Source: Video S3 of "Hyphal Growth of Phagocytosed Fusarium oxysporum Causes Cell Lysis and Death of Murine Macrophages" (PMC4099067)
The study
The authors use live cell video microscopy to follow how J774.1 mouse macrophages interact with germinated microconidia (germlings) of the filamentous fungus F. oxysporum f. sp. lycopersici, wild-type strain 4287.

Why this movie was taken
It is one of the examples used to follow macrophage cell division in the presence of the fungus. Microconidia were germinated for 8 h, stained with FITC (green) before the assay and added to macrophages at a 3:1 ratio. LysoTracker Red in the medium is the phagosome dye (red). The authors scored a germling as fully ingested when its FITC signal diminished. The colours lie over a greyscale image; single panel, 37 °C, DeltaVision microscope. Images were taken at 1 min intervals in assays lasting 6 h. The printed clock runs from 0 to 327 "sec" over 328 frames, so by the methods each unit is probably 1 min and the "sec" label a mistake. No scale bar is visible in the frames checked.

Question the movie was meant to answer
What happens to the central macrophage over time in the presence of the fungus, in particular with respect to cell division?

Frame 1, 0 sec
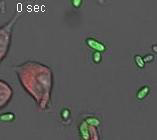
This is a contest between a phagocyte and a growing mould. J774.1 macrophages crawl by actin-driven protrusion, bind fungal wall through surface receptors, and wrap membrane around it to form a phagosome, which normally acidifies as it fuses with endosomes and lysosomes. LysoTracker, a weak base trapped in acidic compartments, reports that acid system. FITC marks the fungal surface present at staining, so wall made later should be largely unlabelled, and the label should dim as a germling is fully ingested. Germlings keep elongating at 37 °C if they stay viable, while J774.1 is a proliferating line, so a macrophage may have to enter mitosis with fungus bound or inside it. The movie asks whether it can, and with what outcome.

At the start, the most completely visible macrophage looks to be in interphase: it is spread and tapered, drawn out at its ends, rather than rounded as for mitosis. Its LysoTracker signal is concentrated to one side of a paler area, probably the nucleus. It holds no obvious FITC-labelled fungus, and the nearby germlings are free and bright, so uptake has not visibly begun there. Another macrophage, only partly in view, already has two germlings against it, but whether they are bound or partly engulfed is unclear.

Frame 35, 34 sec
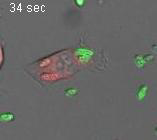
The macrophage goes from tentative probing to active capture of fungus. Around clock 1–8 it extends and withdraws a ruffled process, and at 1–2 a single free germling rests against its flank but is not held. For most of the interval it then stays put, reshaping its margin, until a thin protrusion extends toward the paired germlings; within about six clock units (probably minutes) the cell has stretched out and reached them. This speed fits actin-driven advance at the front with the rear pulled along. The pair now sits compacted at the leading end, with a thin ruffled sheet beyond it, probably being bound and wrapped. FITC remains bright, so by the authors' criterion ingestion is incomplete. The germling that brushed the flank is still free, so neither proximity nor brief contact ensured capture.

The neighbour's two germlings lose their FITC between 0 and 1, consistent with uptake, before it leaves view.

The earlier note's impression that uptake had not begun may be wrong: two LysoTracker-rich, germling-sized bodies in the cell are probably acidic phagosomes holding earlier prey. The whole-cell LysoTracker jump at 14–16 coincides with brighter FITC on free germlings, so it is largely an imaging change. The cell remains elongated, with no mitotic rounding.

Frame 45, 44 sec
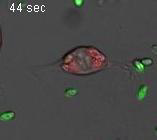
The macrophage completes uptake of the captured pair, then rounds up. Their FITC falls sharply within about two clock units and is nearly gone one unit later, while free germlings stay bright, so bleaching is unlikely. By the authors' criterion they are now fully ingested. Fluorescein dims in acid, so the loss probably reports a sealed, acidifying phagosome, and LysoTracker then builds up at that end, consistent with lysosomal fusion.

Over the following units the cell draws in its rear and its broad leading sheet, becoming a compact, steep-edged lens with thin processes at both ends. The front processes reach toward the next germling pair, which shifts slightly and may be touched.

Rounding with retraction fibres could be mitotic entry: the rounded, nucleolus-like bodies in the pale centre give way to a blurred transverse band, with acidic vesicles on either side. A compact post-feeding shape or a focus change could look similar, and no chromosomes are labelled, so division remains unproven.

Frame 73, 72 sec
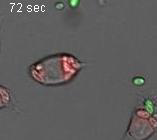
The macrophage goes on feeding, taking prey from both of its ends. The thin front processes thicken into an arm that reaches the next germling pair by clock 48–49; the nearer germling loses its FITC by 50, while the outer one is carried on the tip. A third germling, first seen beyond the pair, meets the tip at 54–55 and dims by 57, and the outer one dims at 59. The arm then shortens, probably by actomyosin contraction, drawing all three into the cell body by about 63. At the opposite end a small round FITC-labelled fungal cell, which arrived by 55 beside the long-ignored single germling, touches the macrophage at 60 and has lost its label by 62; its neighbour escapes. LysoTracker brightens at the arm's end, consistent with lysosomes fusing with the new phagosomes.

The cell then shifts away and becomes compact again, trailing a retraction fibre. The central streaks become less distinct after about 57, and at 63–71 a round pale area with nucleolus-like bodies is visible instead. The nucleus was therefore probably still intact, which weakens my earlier reading of mitotic entry at 44.

A neighbouring macrophage arrives with FITC-bright prey against a germling-sized LysoTracker-positive body, probably an earlier meal.

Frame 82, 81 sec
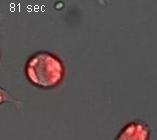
The macrophage now rounds up fully, making mitotic entry the better reading. The nucleolus-like bodies still seen in the clear centre around clock 71 are no longer resolved after about 74, as expected if nucleoli disassemble. Its remaining retraction fibre is lost by about 75, and the pointed lens becomes almost circular by 78, as expected when adhesions weaken and cortical actomyosin tension rises. Acidic compartments, some probably holding ingested germlings, lie on opposite sides of a clear, finely granular zone. A spindle excluding these bulky organelles could explain that, but an intact nucleus slightly out of focus could too. No resolved metaphase plate, chromosome separation or furrow is visible, so the cell has not demonstrably divided.

LysoTracker jumps between 78 and 80 in all visible macrophages together, which points to imaging or dye conditions rather than mitosis-linked acidification.

The lower neighbour's bound prey loses FITC over 72–75, consistent with uptake. It then withdraws with bright acidic bodies near its leading end, while the nearby free germling leaves view, its fate unknown.

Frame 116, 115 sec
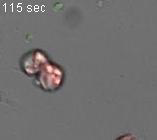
The macrophage divides: after staying round from about clock 78 to 110, it elongates at 111–112, a furrow cuts in by 113, and it is pinched into two joined lobes by 115. This settles the earlier doubt in favour of mitosis. Half an hour of rounding, if units are minutes, then a furrow within about four units fits spindle assembly and chromosome alignment followed by an actomyosin ring contracting after anaphase, though the chromosomes and ring themselves are unlabelled. The lobes still touch at a narrow waist, so abscission is not shown.

While round, the cell carries its acidic compartments around a clear centre, probably the spindle region. Both lobes inherit LysoTracker-positive bodies, with about 1.4 times as much signal in one, so ingested fungus was probably shared out unevenly and did not block furrowing. The overall LysoTracker decline also affects neighbouring cells, so it need not mean lost acidity.

A free germling appears nearby by 92 but is not captured. It lies beyond the cell's edge, and the rounded cell puts out no process toward it. Mitosis need not be the reason, because J774.1 cells attempting division can still phagocytose Candida (PMC3430961).

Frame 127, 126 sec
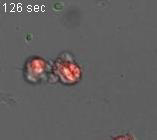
The macrophage moves from furrowing to late cytokinesis, and its two daughters pull apart. The waist narrows up to about clock 119; from 120–121 the cell bodies move apart, with a short strand and pale, blebbing cytoplasm filling the space between them. By 126 that link has become small, rounded processes in the gap. Abscission still cannot be confirmed, since a fine midbody bridge could persist unresolved.

From about 120 the daughters push out pale blebs or ruffles, mostly at their facing sides and more strongly in the larger one. This is probably cortical tension relaxing and actin protrusion resuming before respreading. Blebbing from damage could look similar, but neither daughter has collapsed or lost its acidic compartments. Thin retraction fibres beside the cells show where the mother was anchored.

Both daughters keep LysoTracker-rich bodies, the larger about twice as much, supporting unequal inheritance. In the smaller they gather into one cluster, perhaps around the centrosome. The nearby germling stays FITC-labelled and uncaptured.

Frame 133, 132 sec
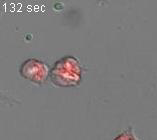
The daughters are leaving cytokinesis and starting to respread. In the larger, the blebs at clock 127–128 are replaced on the side facing its sister by a broad, thin sheet at 129–130. By 132 most protrusions have merged into a fuller, smoother outline. This sequence fits cortical actin being rebuilt beneath the blebs and protrusion taking over, and such recovery weakens the damage explanation. The smaller daughter smooths sooner, becoming a flatter oval with a pale rim by about 129.

The small processes in the gap shrink to a point of near-contact at 130–131, with a narrow space at 132. A midbody remnant or bridge could lie there, so abscission remains unconfirmed.

The smaller daughter's LysoTracker signal now lies toward its sister, beside a clearer area that may be the re-forming nucleus. The larger keeps long, rod-like acidic bodies, probably phagosomes holding germlings, so its fungal load has not prevented early recovery. Neither daughter has resumed capture.

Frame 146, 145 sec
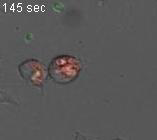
The daughters are returning to interphase organisation at different rates. The smaller becomes polarised: its acidic compartments gather toward its sister, leaving a broad clear region that probably contains the re-forming nucleus. A thin process persists at its lower edge from about clock 134, and its far side briefly draws out to a point near 138, suggesting renewed adhesion and tentative protrusion rather than migration. The larger daughter also segregates its vesicles from a clear zone, but rounds up by 145, so my earlier note overstated its respreading. Bulky phagosomes or slower re-adhesion could contribute.

Within the smaller daughter's acidic cluster, FITC appears to overlap LysoTracker repeatedly from 134. This is probably residual label on ingested fungus, supporting inheritance by both daughters, though its strength varies with imaging conditions. The daughters remain side by side, nearly touching at 145, so abscission is still unresolved. The nearby germling remains uncaptured.

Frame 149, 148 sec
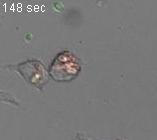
The smaller daughter moves from tentative to firm respreading and takes up the bipolar, tapered form its mother had before mitosis. Its side facing away from its sister sharpens to a point by clock 146, then sends out a thin process that by 148 reaches well beyond the cell body, while the process at its lower edge thickens into a short foot. Its outline also becomes thinner and more angular, as expected if actin-driven protrusion and new adhesions are flattening the cell.

The larger daughter lags but also breaks its roundness, becoming lopsided at 146 and angular by 147–148. It keeps its bulky acidic bodies opposite a clear zone, probably the nucleus.

Two compact FITC-positive bodies now stand out within the smaller daughter's acidic cluster, strengthening the case that it inherited fungus. The weaker LysoTracker accompanies an image-wide brightness shift, so it need not mean lost acidity. The daughters still nearly touch, leaving abscission unresolved, and the nearby germling remains free.

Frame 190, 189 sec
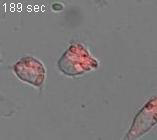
The daughters separate into independent cells, and the smaller one captures prey. A gap opens between them at about clock 150, is briefly spanned by fine processes at 160–161, and then widens as the larger daughter moves away. No strand remains visible by 173–189, so abscission is probably complete.

The smaller daughter resumes phagocytosis at about 168–169, sending a process up to the nearby germling. It draws the germling down to its surface by 171–172, and by 173 the germling's FITC has gone while another free germling stays labelled, so by the authors' criterion it is ingested about an hour after furrowing, if units are minutes. The cell then stretches into a bipolar form at 175 and becomes compact, its lower process reduced to a fibre by 189.

The larger daughter polarises. By about 160 it tapers away from its sister, with its bulky acidic bodies, probably germling phagosomes, packed toward the tip and a clear, probably nuclear, region behind. By 189 it has a blunt tip and a second ruffled bulge, fitting actin-driven exploration.

LysoTracker rises in both daughters from 172, and FITC drops at 179 even on the remaining free germling, so fading inherited FITC cannot be read as digestion. Another acidic-vesicle-rich macrophage crawls into view by 182.

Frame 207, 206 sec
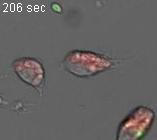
The larger daughter settles, for now, on one direction of protrusion. At clock 189–198 it holds two competing tips, and the upper one even puts out a thin process. By 200 that bulge is drawn in and the tip facing away from its sister sends out a thin, ruffled sheet, which reaches far ahead by 203. By 206 the body has followed into a long taper with fine fibres at its point. This is probably one actin-rich front winning while contraction suppresses the other. Its acidic bodies lie along the new axis beside the clear, probably nuclear, zone.

The smaller daughter stays compact, probing with thin processes at its lower edge. A ruffled process nearby probably belongs to an out-of-view macrophage, though an unlabelled hypha is possible.

The incoming neighbour reshapes and carries FITC-bright fungus against its LysoTracker-rich region. The overlap suggests uptake, but sealing is unproven. The remaining free germling's FITC returns at 206, confirming that its earlier dimming was not loss of label. It looks about a third longer than at 57–90 in similar focus, so it is probably elongating slowly.

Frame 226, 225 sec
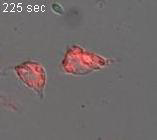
The larger daughter keeps exploring without moving off. Its ruffled sheet stretches far from its sister at clock 209 but is largely withdrawn by 212, when a second, curved sheet rises from its flank toward the free germling. That sheet falls short, thins to a fibre by 216 and is gone by 222, while the original tip reaches out again modestly; at 225 the flank bulges once more. Two actin-rich fronts probably alternate without either gaining enough adhesion to pull the body along.

The smaller daughter becomes angular and extends fine processes at both ends, around a clear, probably nuclear, region, also with little net movement.

The ruffled process near it is now followed by a LysoTracker-positive body, supporting a macrophage rather than a hypha. The fungus-bearing neighbour withdraws from view, trailing a probable retraction fibre, so its ingestion is unresolved. The LysoTracker rise and the free germling's FITC dimming accompany a focus change, so neither shows altered acidity or uptake.

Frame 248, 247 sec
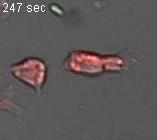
The larger daughter again alternates between two fronts, and this time the one facing away from its sister wins some ground. The flank bulge is gone by clock 229 as a blunt lobe and thin sheet push ahead at the tip. The flank then rises again toward the germling, and by 240 the cell is triangular, with LysoTracker-rich bodies drawn into the peak and a long, branched process at the tip. The peak shrinks to a fibre by 243 and vanishes by 247, while the cell stretches forward behind a ruffled sheet. Fronts probably compete for actin and adhesion, with contraction pulling in the loser.

The waist at 247 is unlikely to be a second furrow: no rounding precedes it, and a similar neck at 229 was temporary. Cortical contraction, or bulky phagosomes and nucleus lagging behind the front, is likelier.

The smaller daughter stays tapered and anchored, probing with fine processes. The germling remains uncaptured, but at 235–247 it is about a fifth longer than at 205–214 in similar focus, so it is probably alive and growing. Its brighter image by 236 accompanies a focus change.

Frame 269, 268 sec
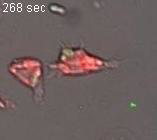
The larger daughter gives up the ground it had just won. It first sends a long process still farther from its sister at clock 251–253, but its waist smooths out by 254, confirming that it was not a furrow, and by 258 the cell is a compact spindle with only a thin process left at the former front. It then shifts back toward its sister. By 268 it has raised a peak on the germling-facing flank, sent a process toward its sister and put out fine spikes, probably actin-based filopodia as new fronts form and contraction empties the old one.

A FITC-positive, LysoTracker-poor body appears on this flank at 265 and lies in the peak by 268. No germling was seen arriving, so it is probably inherited fungus moved or brought into focus; a less acidic phagosome is possible. The smaller daughter shows FITC along one margin from 250, either inherited prey or the germling it captured at 169–173. It stays anchored while its lower process extends, withdraws and broadens again.

The free germling briefly swivels at 250, so it is loosely held and uncaptured, and it continues to lengthen. A small FITC-bright particle arrives by 264, unattended.

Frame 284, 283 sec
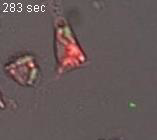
The larger daughter now turns decisively toward the free germling. Its flank peak sends out a ruffled process by clock 270 and broadens into a sheet by 273, while the opposing process thins to a fibre and disappears by 278. The cell body then stretches into a long wedge behind this front, as expected when one actin-rich front wins and the rear contracts. Dark, round bodies behind the ruffles are probably macropinosomes.

The sheet reaches the germling around 278, when the germling swings upright beside its tip, suggesting contact. By 280 it has left view and the front extends beyond the field, so capture is plausible but unproven. The FITC-positive body travels with the front from the start, so it is separate, probably inherited prey.

The smaller daughter withdraws its lower process by 280 and becomes compact. Two elongated FITC-positive bodies stand out at 283 as its LysoTracker falls while its sister's stays bright. Weaker phagosome acidity could explain both changes, but a focus difference between the cells remains possible.

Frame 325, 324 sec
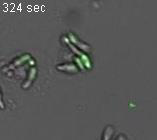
Both daughters die, the smaller first, so division succeeded but did not save the lineage. The smaller daughter's LysoTracker, already falling at 283, is mostly lost by 286 while its sister stays bright, so the decline was failing acidity, not focus as I had allowed. A pale balloon of membrane swells from it at 286–289, then fades. The larger daughter draws in its front and spikes but remains acidic to 301; at 301–304 that signal collapses, leaving a rounded pale ghost that fades by 324.

FITC brightens on the fungus as acidity is lost, more than doubling in the larger daughter between 301 and 302 while its dead sister's is unchanged. Fluorescein probably recovers at neutral pH, so its earlier dimming reported acidification, not digestion.

The exposed germlings bear unlabelled ends, probably newer wall. One in the smaller corpse slowly lengthens its unlabelled tip after death, and an unlabelled point extends from the larger corpse from about 312, so at least some prey probably survived. Unlabelled rods, probably hyphae, also grow steadily in from the field edge after 283.

Swelling then collapse fits membrane rupture, perhaps from germlings growing inside, but inflammatory death such as pyroptosis could look similar.

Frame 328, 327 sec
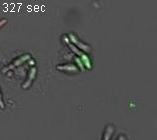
Both daughters stay dead to the end: their remnants do not move, re-form an edge or regain LysoTracker signal, while the fungus they held keeps its FITC. A LysoTracker-positive, rod-shaped structure enters beside the corpses at clock 325 and reaches further in by 326–327. It is probably the leading part of another macrophage, perhaps with an acidic phagosome holding a germling, though its cell body is out of view. Because the dye still labels this structure, dye exhaustion is unlikely to explain the daughters' loss, which supports a real collapse of their acidic compartments. Whether the newcomer will take up the debris or exposed germlings is not shown.

The exposed germlings change little in these last three units, but the slow tip growth seen since the deaths shows that some are viable. It does not show that growth killed the cells, so intracellular growth as the cause remains a plausible guess. Overall, the macrophage ingested fungus, completed mitosis and passed prey to both daughters, but both died about three hours after cytokinesis, if units are minutes.

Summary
The system is a contest between J774.1 macrophages, which capture and acidify prey, and germlings that survive inside some of them. The clock units are minutes: in a companion movie with the same clock, the furrow appears at 130, which its legend gives as 130 min. The central macrophage reaches a germling pair by 34, and the prey's FITC fades by 37. Between 48 and 63 it hauls in three more germlings on a front arm and takes a small fungal cell at its other end. It then detaches, becomes round by 78, and stays round until 110 with acidic compartments around a clear, probably spindle-containing zone. A furrow cuts in by 113, and the daughter bodies move apart from 120. Both inherit acidic bodies, probably phagosomes holding fungus, with up to twice the signal in the larger. They respread unevenly and are separate by about 173. The smaller stays nearly in place but captures another germling at 169–173; the larger explores with competing fronts. LysoTracker collapses in the smaller at 283–286, followed by membrane ballooning, and in the larger at 301–304. By 327 both are remnants around exposed, FITC-positive germlings, one of which visibly lengthened after death. The cause of death is not shown.

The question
The central macrophage ingests fungus, divides once into two daughters, and both daughters later die. The movie answers the division part clearly: mitotic rounding (78–110), furrowing (113–115) and separation (120 onward) are visible, although abscission is only inferred from the absence of a strand by 173–189. Prey passing to both daughters is well supported by inherited acidic bodies and FITC within the smaller daughter at 148. Germlings in both remnants at 327 agree, though one in the smaller may be its own later catch. Death is clear at 283–327. The movie answers only partly how the fungus matters. Ingested germlings did not prevent division here, whereas in another movie of the study a hypha spans the furrow and the daughters fuse again. In published work on the same cell line, 0.9% of divisions failed without fungus and about 36% with live Candida, with hyphae across both daughters in every failure (PMC3430961). One dividing cell cannot show whether germlings delayed division or killed the daughters.

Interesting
First, FITC brightens on fungus as LysoTracker is lost, more than doubling within one minute in the larger daughter while its sister's is unchanged. Fluorescein probably recovers at neutral pH, so its fading would report acidification rather than digestion. I am confident, though imaging changes contribute to other FITC shifts. Bafilomycin, or a pH-insensitive wall dye beside FITC, would test this.

Second, the fungus stays viable. The free germling near the larger daughter lengthens between 205 and 276, unlabelled rods grow in from the field edge after 283, and an unlabelled tip lengthens in the smaller corpse. New wall made inside the macrophages might therefore strain or rupture them, as the legend of another movie of the study describes. My confidence in growth is good, but only moderate in growth as the cause. A cytoplasmic fungal reporter, killed germlings, and membrane-integrity or caspase-1 assays could separate growth-driven rupture from pyroptosis.

Third, the daughter with less inherited acidic signal lost acidity first, about 18 minutes before its sister, but it had also captured an extra germling after division. Load at division alone may not set survival; later feeding, germling position or a shared inherited injury could matter. My confidence is low from one pair. Counting inherited and newly captured germlings and death times across many sister pairs would test it.

